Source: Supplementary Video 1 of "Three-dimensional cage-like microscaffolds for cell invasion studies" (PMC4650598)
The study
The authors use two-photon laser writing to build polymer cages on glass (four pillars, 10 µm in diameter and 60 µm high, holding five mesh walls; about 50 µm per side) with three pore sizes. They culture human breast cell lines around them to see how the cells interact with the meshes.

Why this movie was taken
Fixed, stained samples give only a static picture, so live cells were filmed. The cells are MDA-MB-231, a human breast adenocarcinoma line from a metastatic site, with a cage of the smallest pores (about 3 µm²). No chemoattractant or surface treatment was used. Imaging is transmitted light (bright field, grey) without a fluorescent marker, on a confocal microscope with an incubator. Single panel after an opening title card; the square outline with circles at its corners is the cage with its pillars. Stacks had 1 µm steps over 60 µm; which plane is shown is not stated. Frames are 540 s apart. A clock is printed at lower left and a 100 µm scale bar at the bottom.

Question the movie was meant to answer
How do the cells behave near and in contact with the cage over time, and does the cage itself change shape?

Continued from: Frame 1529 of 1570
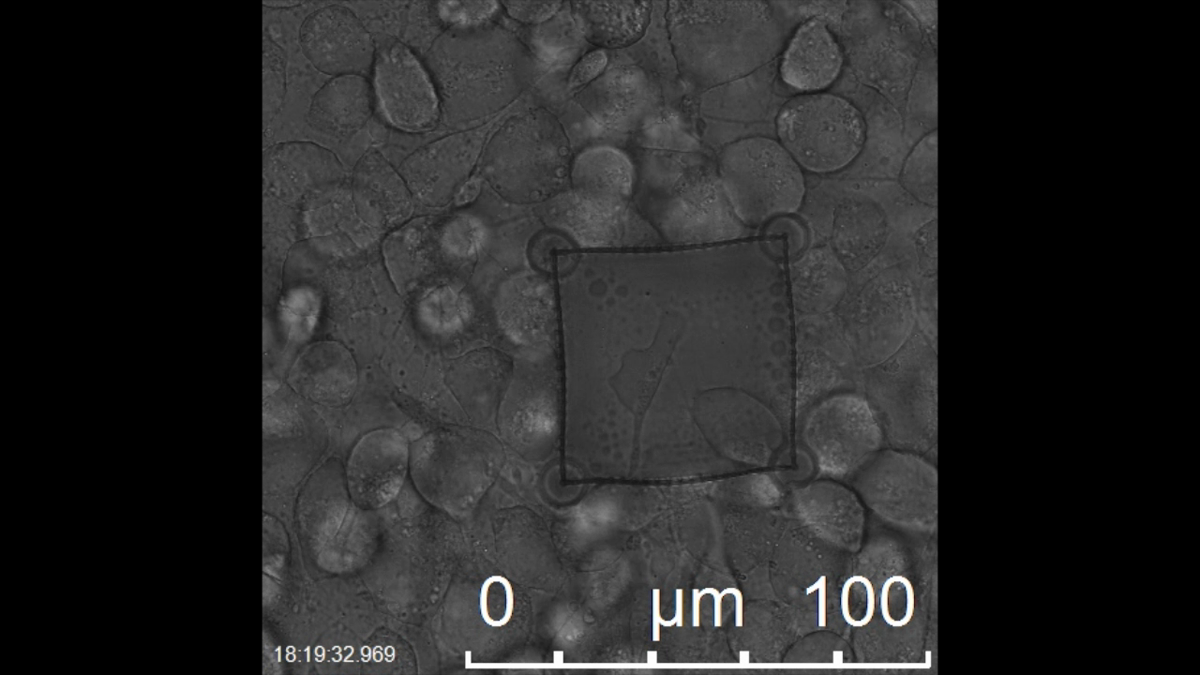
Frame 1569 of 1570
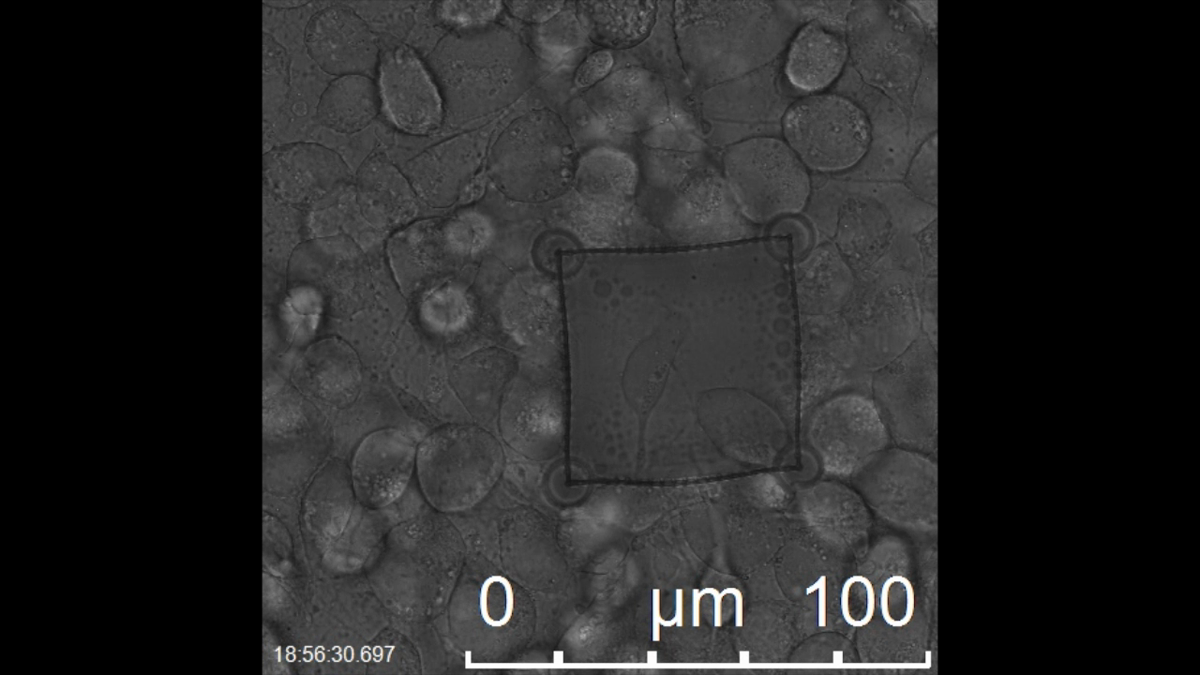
The cell part inside the cage gives up its sideways spread but keeps its inward hold. The angular sheet on its flank becomes a rounder lobe by 18:28 and a smooth, leaf-shaped edge by 18:38, withdrawing about 2 µm. New adhesions there probably failed to mature, so cortical tension smoothed the edge; the spreading I described was transient. On the opposite edge, the fine thread to the corner lobe persists from a small dark knob, so the two inner parts remain visibly linked, by contact or by a trailing fibre. The bulk stays deep inside, still trailing its narrow tail to the lower wall, and the corner lobe stays nearly 20 µm long.

Outside, the larger cell of a touching pair off the lower-left pillar gradually loses its pointed lower end and is round, about 19 µm across, by 18:56, either losing adhesion or preparing for mitosis. The tapered cell below the lower-right pillar also blunts.

After 19 hours, the movie supports lasting cell parts inside the cage outline, but no nucleus or crossing point is resolved, so full invasion remains unshown. The cage only drifts: its walls never visibly bend, so cells deform far more than the mesh.

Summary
MDA-MB-231 cells crawl by actin-driven protrusion, reversible adhesion and actomyosin contraction. The roughly 3 µm² pores should admit thin protrusions but obstruct the nucleus. Cells gripped, slid along and released the outside of the cage throughout, and at first reached inside only briefly. A tapered part near one pillar withdrew or left focus within 37 minutes, and a thin process up to 19 µm deep at 5:23–5:32 was gone by 5:41. One neighbouring cell rounded and blebbed at 3:50, probably dying.

A lasting process entered from the lower wall by 5:51. Its tip was about 25 µm deep at 6:46, advanced in a burst to about 37 µm between 7:05 and 8:00, then held. A thinner process from the opposite wall reached about 15 µm at 6:55 and was gone by 7:14. Between 13:33 and 15:05 the spindle's granules and bulk shifted inward while its length barely changed. A thin sheet spread from its flank from about 17:14, then withdrew by 18:38. A lobe inside one pillar corner appeared by 8:46, jumped from about 9 to 13 µm between 10:19 and 10:28, reached 16 µm by 13:33, and spread again from about 15:23 to nearly 20 µm. Outside, a probable division occurred by 7:23, and many cells rounded and respread. Crossing points and nuclei were never resolved.

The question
Partly answered. Cells near the cage use its walls and pillars as reversible grip (frames 193–321). Brief probing (frames 141, 465) preceded two cell parts that stay within the cage outline from frames 661 and 833 to the end (1569), and neither overlaps a wall line. This supports entry by protrusion and probable inflow of cytoplasm. Complete invasion is not shown: no nucleus or pore crossing is visible, and cells on the roof or at another height could look similar.

The cage's shape is answered more clearly. Its corners keep their spacing and its walls keep their bow to within about 0.2 µm, despite a drift of about 9 µm between frames 393 and 1569, possibly of the stage. Smaller deflections, or bending at other heights, could be missed.

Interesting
1. The two lasting internal parts differ: a tailed spindle with a ruffling tip, and a smooth corner lobe that swelled by about 4 µm in one 9-minute step. They could reflect actin-led and pressure-driven entry. The difference is clear; the mechanisms are guesses, and a change of focus may have added to the jump. Test with LifeAct and membrane markers in three dimensions, inhibiting Arp2/3 or myosin II.

2. The spindle's bulk moved inward (13:33–15:05) without matching tip advance, leaving a narrow tail. Cytoplasm, or a nucleus, may have been drawn through a constriction. I am moderately sure of the shift and unsure of the nucleus. Test with a nuclear label, and with lamin A/C depletion to soften the nucleus.

3. Round cells look more common at the end than at 4:27, and several rounded without visible daughters. Crowding, weakened adhesion or light stress could cause this. My confidence is low, since the focal plane may have drifted and mitotic arrest is possible. Test by counting cell shapes through full stacks with a histone marker, comparing seeding densities and unilluminated controls.

